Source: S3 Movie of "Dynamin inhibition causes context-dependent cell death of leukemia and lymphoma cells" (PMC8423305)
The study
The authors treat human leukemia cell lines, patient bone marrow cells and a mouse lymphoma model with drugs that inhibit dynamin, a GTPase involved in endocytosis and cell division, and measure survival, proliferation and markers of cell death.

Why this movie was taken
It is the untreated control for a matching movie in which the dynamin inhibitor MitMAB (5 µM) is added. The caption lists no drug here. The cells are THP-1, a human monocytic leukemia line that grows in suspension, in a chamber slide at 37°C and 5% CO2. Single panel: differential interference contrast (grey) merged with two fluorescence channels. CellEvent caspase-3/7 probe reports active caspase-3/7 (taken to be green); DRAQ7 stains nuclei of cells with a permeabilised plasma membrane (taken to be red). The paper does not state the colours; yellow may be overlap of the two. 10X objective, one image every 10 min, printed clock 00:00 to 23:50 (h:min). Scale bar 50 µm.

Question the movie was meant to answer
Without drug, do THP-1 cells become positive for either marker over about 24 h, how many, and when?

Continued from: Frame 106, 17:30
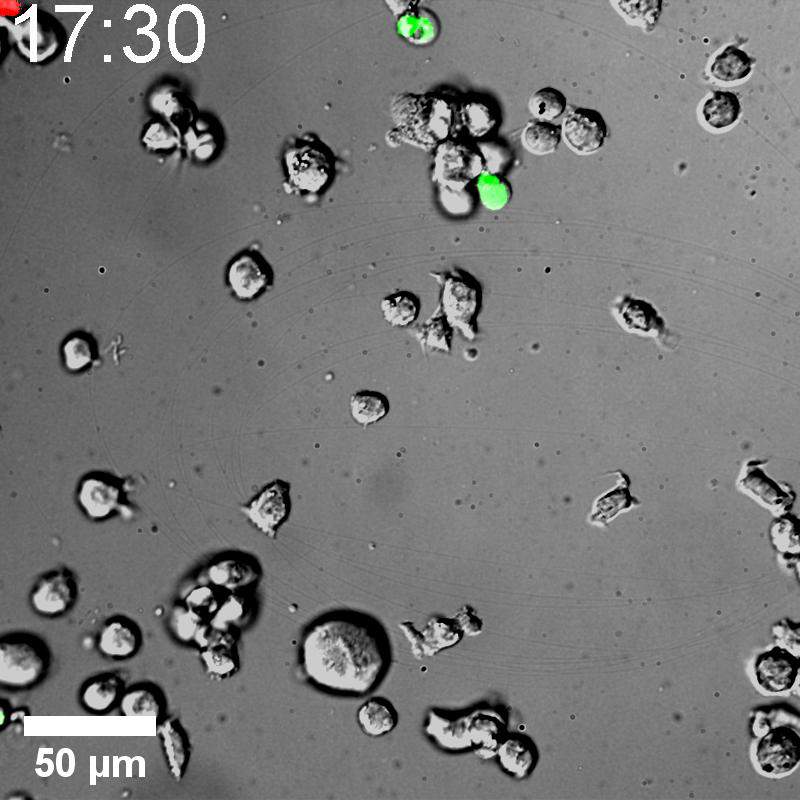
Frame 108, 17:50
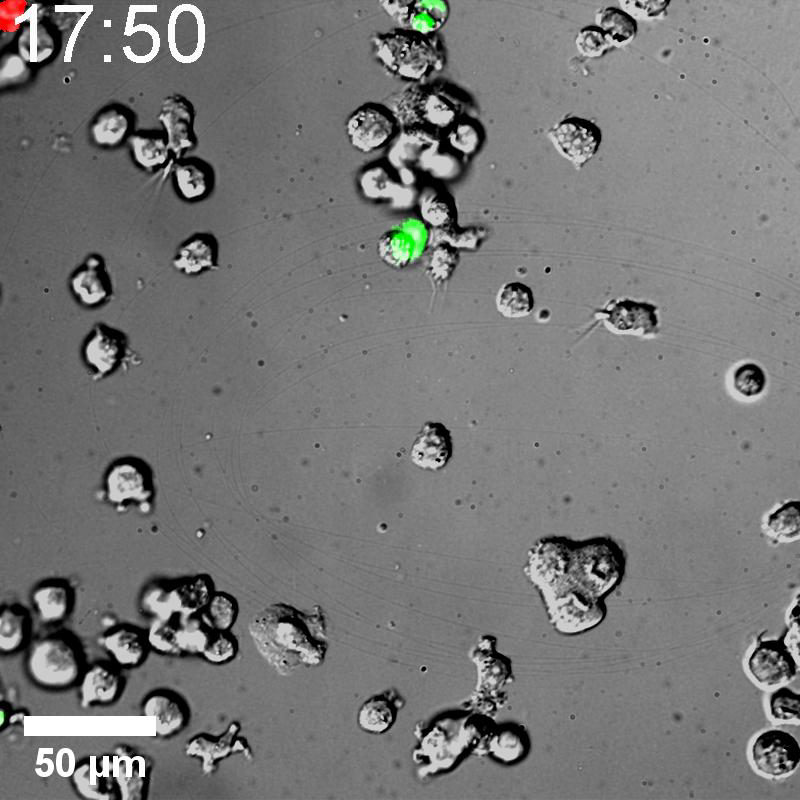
The giant cell may be attempting to divide into three. It remains a smooth oval at 17:40, a neighbour pressed against it, but by 17:50 a body of similar size has three broad lobes meeting at a common centre, without caspase-3/7 or DRAQ7 signal. If it is the same cell, about an hour of rounding followed by symmetrical furrowing fits mitosis with three spindle poles, known in polyploid cells carrying extra centrosomes. No chromosomes are visible, and lobed protrusion or three clustered cells could look similar; separation into daughters would support division. Its displacement of nearly 50 µm per frame probably includes drift or pushing.

The first apoptotic cell, past seven hours if the same, is stretched toward its neighbours at 17:40, then overlaps a ruffled, unlabelled cell by 17:50. Its doubled signal could mean fragmentation, early engulfment or movement during imaging. The other apoptotic cell, still patchy, is leaving view. Neither admits DRAQ7.

Near the lower aggregate, a flattened cell with thin margins suggests that some living cells can spread on the substrate.

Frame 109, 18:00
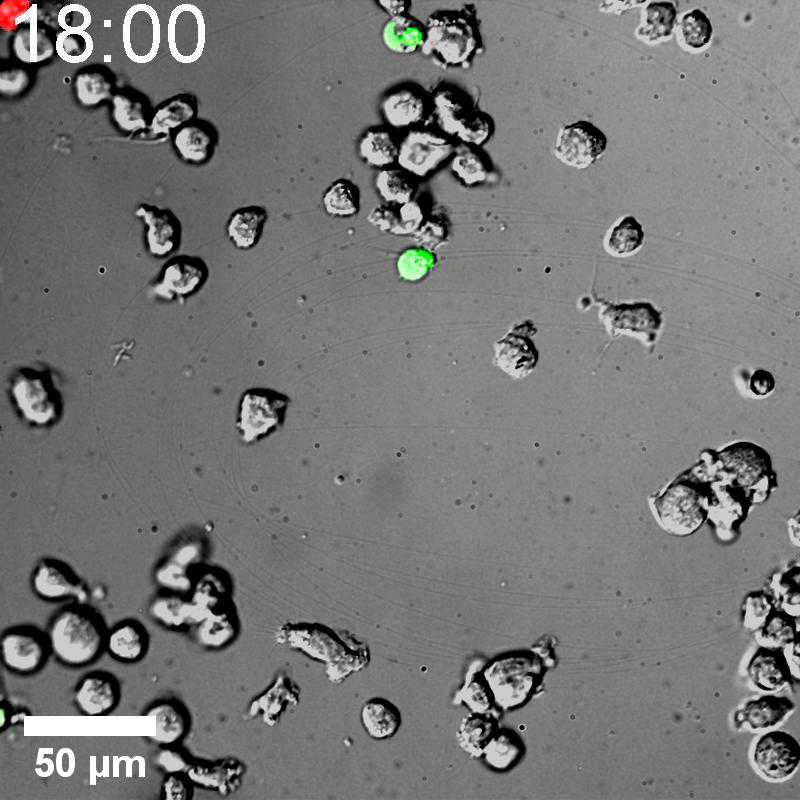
The presumed giant cell's three-way division looks more plausible, though it is not proven. Its three smooth lobes have become two rounded bodies, each about 20 µm across, joined to an irregular, knobbed third portion, still without either marker. Deeper furrows plus blebbing fit late cytokinesis, when cortical tension often makes dividing cells bleb. The uneven third part could instead be a failing daughter, or the group may simply be clustered cells rearranging. The bodies remain in contact, so separation is not shown.

The first caspase-3/7-positive cell is again one compact sphere about 13 µm across, so its doubled signal was overlap or movement rather than fragmentation or engulfment. The second has not left: it is more fully in view, still patchy. Both still exclude DRAQ7.

The flattened cell has drawn in its thin margins and elongated, with ruffles at its ends, so its spreading was transient and probably part of crawling. A small round cell near the margin appears to shrink without gaining a marker; early dying or a focus change could explain this.

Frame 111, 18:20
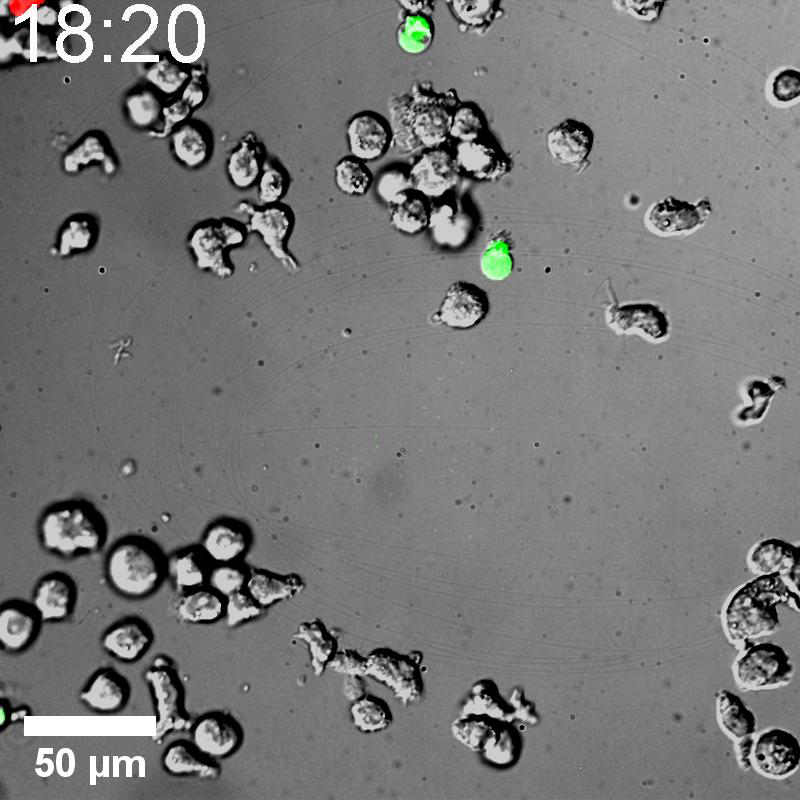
The giant cell's three-way division is not confirmed, and its group appears to come apart. At 18:10 the nearest large body is about 30 µm across, with one smooth face and irregular processes opposite, but it covers only about half the area of the three-part group at 18:00. It therefore cannot simply be the whole group drawn back into one cell. One part may have separated and crossed the nearby margin, or the parts may have been clustered cells that moved apart; furrow regression with strong rounding up is less likely. By 18:20 a similar, curved cell lies against the marginal aggregate. All stay unlabelled.

The first caspase-3/7-positive cell leaves the persistent cluster, lying about 30 µm away at 18:20. A small ruffled, unlabelled appendage stays attached: perhaps a living cell towing it, or its own DNA-poor blebs. The second keeps its rounded outline. Neither shows DRAQ7 entry after this long.

The small cell that seemed to shrink elongates and bends by 18:20, so it was probably rounded and alive rather than dying. In the cluster, another living cell spreads a ruffled margin.

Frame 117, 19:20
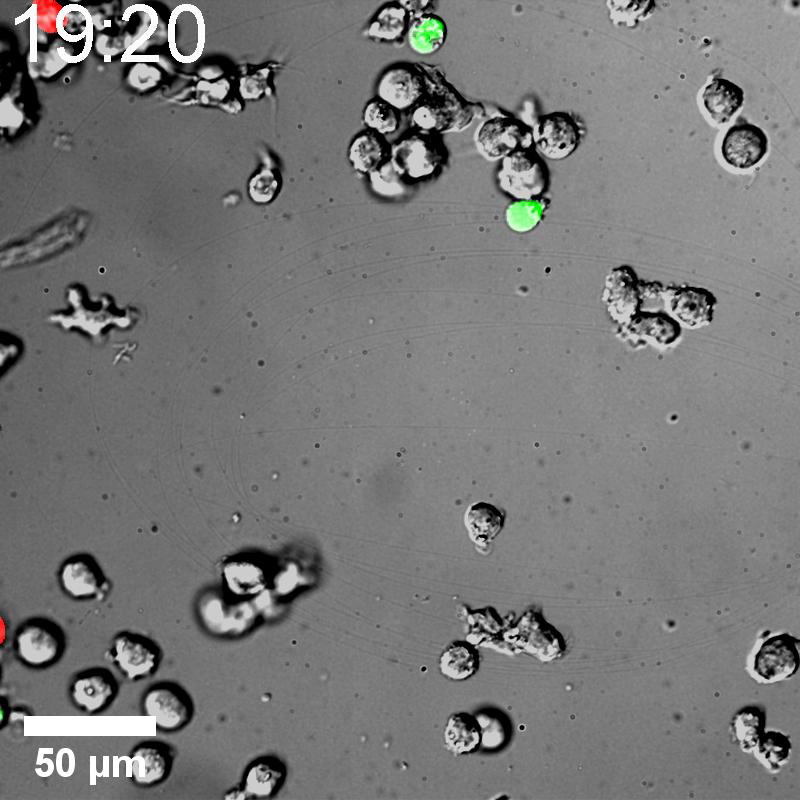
The living population probably completes another ordinary two-way division. A large, smooth, round, unlabelled cell, rounded for at least half an hour, leaves the lower group by 18:30; by 18:40 two similar-sized, blebbing bodies lie where it was heading, joined through 19:00 by a narrowing contact. Mitotic rounding followed by blebbing cytokinesis fits this well, although movement between frames means that two meeting cells cannot be wholly excluded, and their identity is later lost among other cells. The presumed giant cell leaves view by 18:50, so its origin and fate cannot be tested further.

The first apoptotic cell, if the same, passes nine hours of caspase-3/7 signal without DRAQ7. Its ruffled appendage persists while the cell lies nearly stationary, away from neighbours, from 18:40 to 18:50, favouring its own blebs over a living cell towing it. Living cells stream out of the cluster and touch it again by 19:20, without becoming labelled. The second also excludes DRAQ7.

A DRAQ7-positive body first shows at the left margin at 19:20, its time of death unknown; another has stayed at the upper-left corner since 16:40.

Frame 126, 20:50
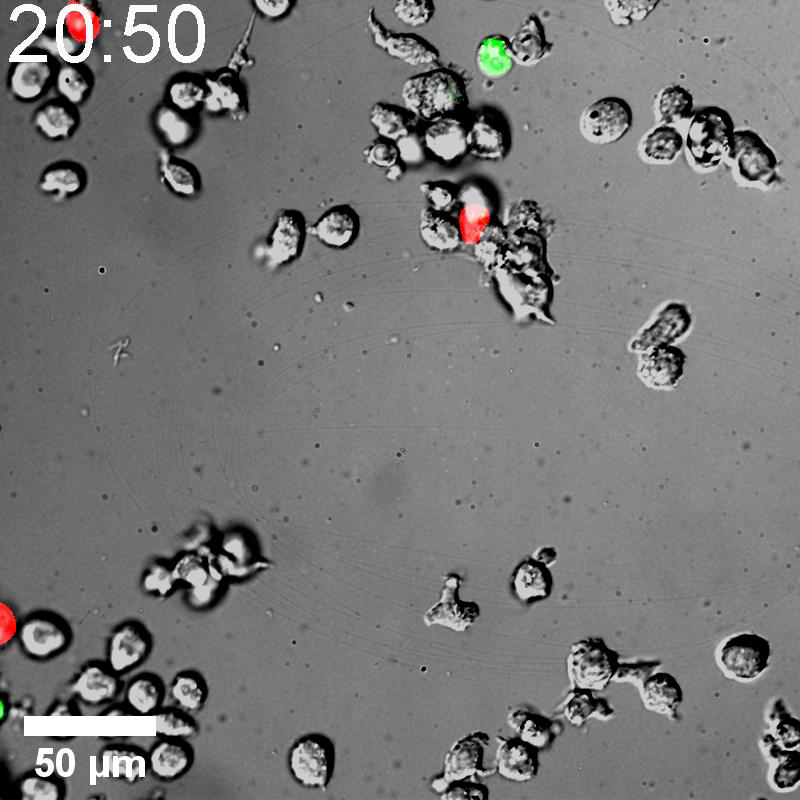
The culture's background of death now includes a DRAQ7-positive body among living cells, and it may be losing membrane integrity in view. A group of cells enters from the left margin at 19:20; at 19:30 a weak DRAQ7 patch about 6 µm across lies within it and grows to a full nucleus, about 12 µm, by 20:00. This could be DRAQ7 entering a newly leaky cell, or an already dead cell arriving with the blurred group and coming into focus, so its time of death stays uncertain. Caspase signal is essentially absent. It travels roughly 160 µm to lie against ruffled cells below the persistent cluster by 20:50, probably towed or pushed as two groups merge around 20:00–20:20 and separate again. It appears round at 20:20 but elongated at 20:40–20:50, so neighbours may be squeezing it or starting to engulf it.

Two caspase-3/7-positive bodies lie close together at 20:40, the lower one smaller; only the more recent arrival is clear at 20:50. The first apoptotic cell is probably the missing one, over ten hours after its signal appeared, with no DRAQ7 entry seen. Faint caspase specks over a large ruffled cell raise the possibility of engulfment, but loss of focus or breakup is equally possible. Elsewhere, no intact neighbour visibly switches on either marker.

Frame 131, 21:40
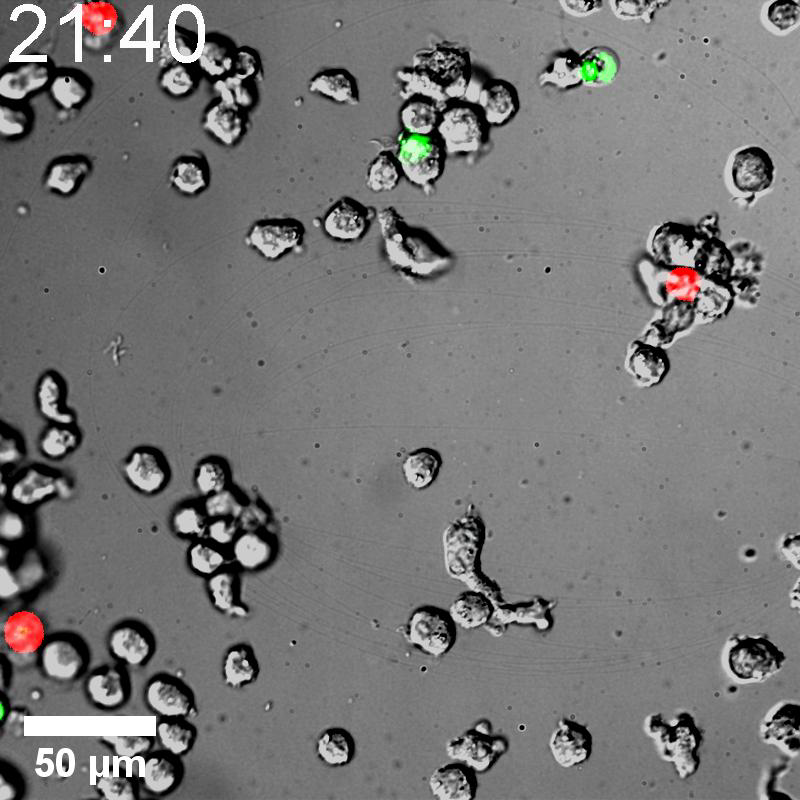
The first apoptotic cell has probably been out of focus in the persistent cluster rather than broken up or digested. Only faint, intermittent caspase-3/7 specks show there until 21:20 and almost none at 21:30, then a bright patch about 12 µm across overlaps an unlabelled cell at 21:40. Its size fits the missing cell, which would now be over eleven hours caspase-positive without DRAQ7. A fresh activation is possible, but so sudden a gain favours a return to focus.

The other apoptotic cell travels about 40 µm beside a living neighbour, still rounded and still excluding DRAQ7.

The DRAQ7-positive corpse moves some 80 µm with a group of crawling cells and looks round again by 21:40, so its elongation probably reflected squeezing. Weak caspase signal shows over it at 21:10–21:20 and fades, hinting that it died by apoptosis, though a fragment could overlap. Its escorts change, briefly spreading with fine processes, yet stay unlabelled. The left-margin DRAQ7 body carries a small caspase-positive core from 21:00 and is fully in view by 21:40. It is therefore an already dead cell with some caspase activity, probably late in apoptosis.

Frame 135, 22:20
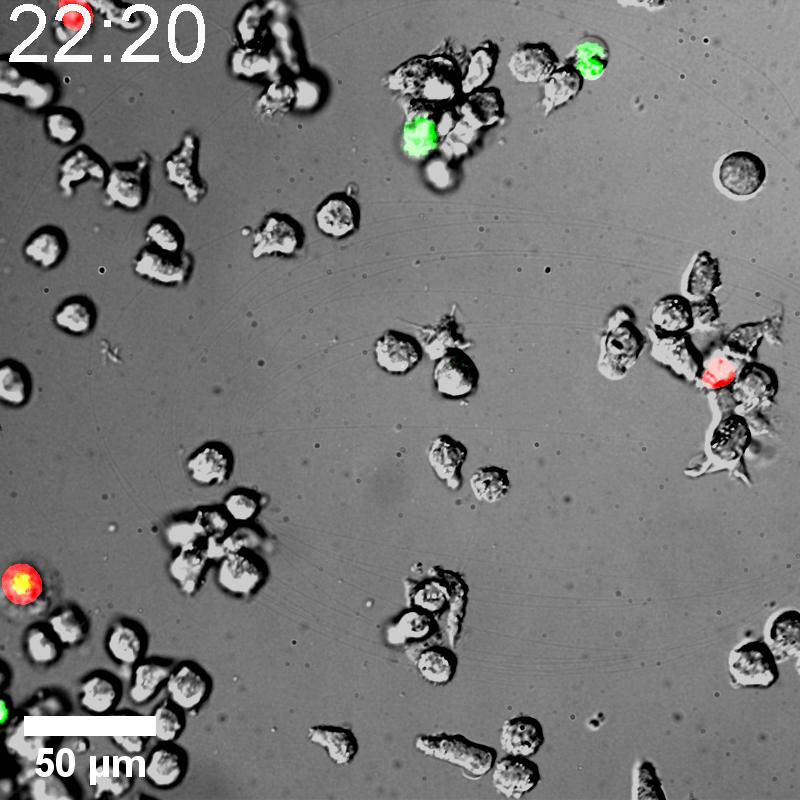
Cell division continues beside the dead: a smooth, round, unlabelled cell near the left margin elongates at 22:00 and is cleaved into two equal bodies by 22:10, which separate as rounded daughters by 22:20. Two-way cytokinesis therefore still works late in this drug-free culture.

The left-margin corpse again looks like a late apoptotic cell, because its caspase-3/7-positive core inside the DRAQ7-positive nucleus is clear at 22:20, larger than before. It is out of view from 21:50 to 22:10, so this could be a second corpse, but the small core seen earlier favours the same one. Neither marker's onset was seen, so it adds to the count of dead cells without dating a death.

The first apoptotic cell dims to partial patches at 21:50–22:00, then is again bright, compact and about 13 µm across by 22:10. This supports loss of focus over breakup; if it is the same cell, caspase signal has lasted over twelve hours without DRAQ7. The other one also excludes DRAQ7.

The other DRAQ7-positive corpse is ringed by living cells at 22:10, which then spread and extend processes over it. They may be probing or beginning to engulf it, but no uptake is shown, and they remain unlabelled.

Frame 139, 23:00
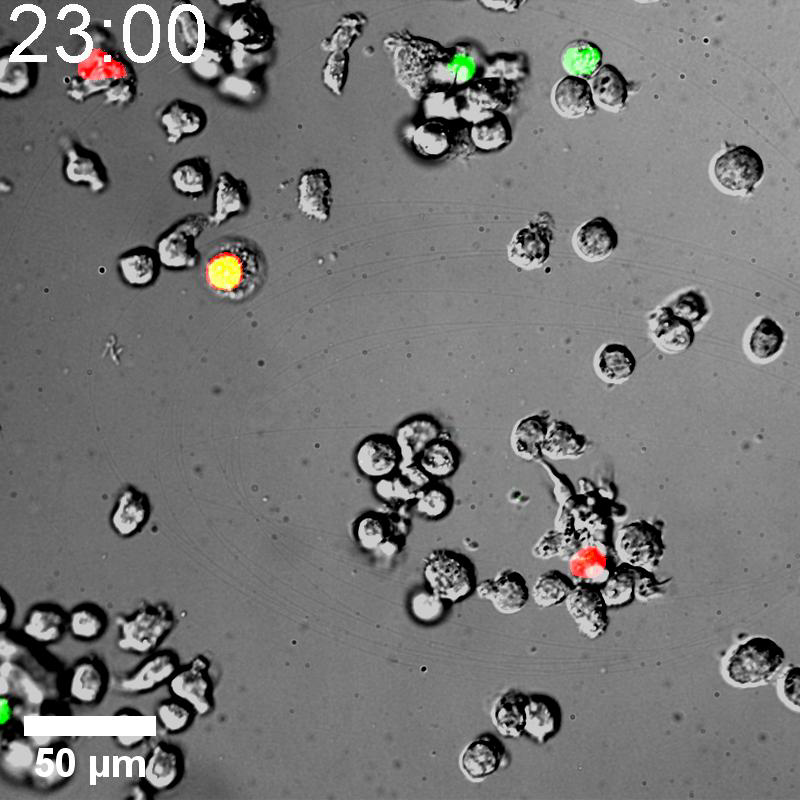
The double-positive corpse now looks more like a swollen, lysed cell than a classic shrunken apoptotic one. A smooth, unfragmented nucleus about 13 µm across sits off-centre in a pale, ballooned body over 20 µm wide. Its caspase-3/7 signal expands from a small core to nearly the whole nucleus, after DRAQ7 was already inside. Secondary necrosis, or another lytic death with caspase activity, could explain this; freed probe may have spread across DNA, though focus could contribute. It moves about 140 µm, apparently alone at 22:30 and then beside living cells, so drift and towing probably both contribute.

The first apoptotic cell vanishes at 22:50 and partly reappears by 23:00; the other stays in view, compact and rounded. Both exclude DRAQ7. Living cells carry the ringed DRAQ7 corpse along without visible uptake. The DRAQ7-positive body that has stayed at the upper-left corner since 16:40 moves fully into view by 22:50, with an irregular outline among living cells. It was labelled throughout, so its death is not new. A solitary round cell nearer the opposite margin, rounded for hours, has not divided, so rounding alone is no proof of mitosis. The two new daughters near the left margin stay unlabelled.

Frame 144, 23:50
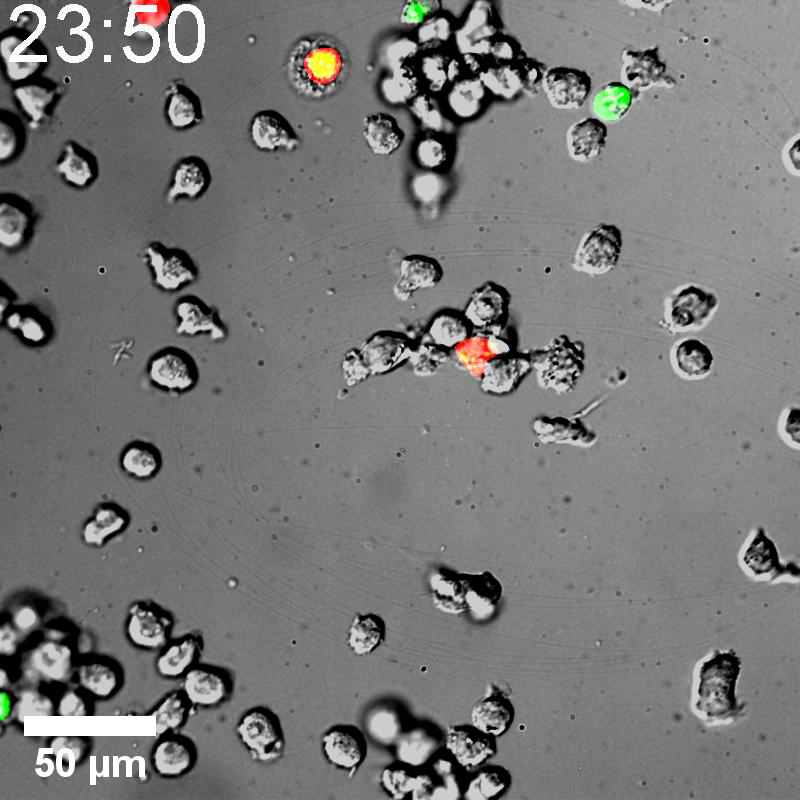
The untreated culture ends largely alive: about six labelled bodies lie among more than fifty crawling, unlabelled cells. More cells are in view than at the start, but movement into the field prevents reading this as growth.

The ringed corpse, earlier nearly caspase-negative, shows caspase-3/7 signal within its DRAQ7-positive nucleus from 23:10, strongest at 23:30–23:40 and weaker by 23:50. Late apoptosis fits better than caspase-free lysis, though an overlapping fragment could contribute. Living cells carry it about 90 µm, fastest from 23:20 to 23:40, without visible uptake.

Where the swollen corpse should lie at 23:40, a larger body shows only DRAQ7; both signals are back by 23:50. If it is the same body, focus probably explains this, weakening the earlier idea of probe spreading.

The first apoptotic cell, if followed correctly, reaches nearly fourteen hours without DRAQ7; the more recent arrival also excludes it. The caspase-positive object at the left margin, cut off by the edge, has stayed there almost without moving since 13:50. Overall, the clearest activation in view came at 10:00, with weaker candidates at 02:10 and 11:30; the only possible DRAQ7 entry in view was the ringed corpse near 19:30.

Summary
THP-1 cells stay viable by keeping executioner caspases inactive and their plasma membranes sealed, and nearly all did so for 24 h. Living cells crawled throughout, extending and retracting tails and ruffles, and formed groups that packed and loosened, probably through weak, reversible adhesion. They also divided: a round cell split into two by 09:10 and another by 22:10, with a third probable division at 18:40. At 00:00 more than forty cells included one double-positive corpse. The clearest apoptosis to begin in view appeared at 10:00 in the persistent cluster: a small, rounded cell with caspase-3/7 signal but no DRAQ7. If followed correctly, it kept that state to 23:50, with brief losses, as at 13:10 and 15:20, probably when lifted out of focus. A cell at the left margin shed vesicles and condensed by 08:20, but gained only faint caspase signal at 11:30–12:00. A second bright caspase-positive cell entered already labelled at 16:10. Living cells touched and probably carried corpses without becoming labelled. By 23:50 more than fifty unlabelled cells surrounded about six labelled bodies.

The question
Yes, some untreated cells are marker-positive, but few: one corpse at 00:00 and six bodies at 23:50 (three caspase only, one DRAQ7 only, two both), some cut off by the field edge. The clearest caspase-3/7 activation falls between 09:50 and 10:00, although arrival of an already positive cell is possible; weaker candidates are at 02:10 and 11:30. One cell may have admitted DRAQ7 in view between 19:30 and 20:00, or come into focus already dead. Most other labelled bodies entered already labelled, so their appearance after 14:00 does not date their deaths or prove that death accelerated. Movement through one field prevents a true death rate. Frames at 00:00, 10:00, 19:30 and 23:50 show this best. In the matching MitMAB movie, about fifty labelled objects fill the field by 23:50, roughly half of them double-positive, rising from about 06:00, so the background here is low.

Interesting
1. The first apoptotic cell apparently kept DRAQ7 out for nearly fourteen hours (10:00–23:50). Confidence is moderate, because identity was sometimes lost, but in the MitMAB movie several stationary cells also stay caspase-positive without DRAQ7 for eight hours or more, so slow secondary necrosis is plausible. Isolated cells with annexin V and DRAQ7, tracked for 48 h, would test this.

2. Cytokinesis completes without drug (09:10 and 22:10, high confidence). MitMAB blocks abscission and makes HeLa cells polyploid before apoptosis (PMC3142233), so these divisions are a useful baseline. A giant cell nonetheless existed here; its three lobes at 17:50 could mean multipolar division, but the group seemed to come apart by 18:10 and could have been clustered cells (low confidence). Live histone and tubulin labels would show spindle poles and nuclear number.

3. Living cells contacted corpses for hours without shown uptake (19:30–23:50), while one double-positive corpse looked ballooned. Contact is well supported; poor engulfment is a guess, testable with pH-sensitive labelled corpses, with and without PMA differentiation. Ballooning might reflect secondary necrosis; caspase-3-cleaved gasdermin E can drive this in some cells (PMC5216131), but its loss did not reduce it in THP-1 (PMC6288192), so another rupture route should be sought.

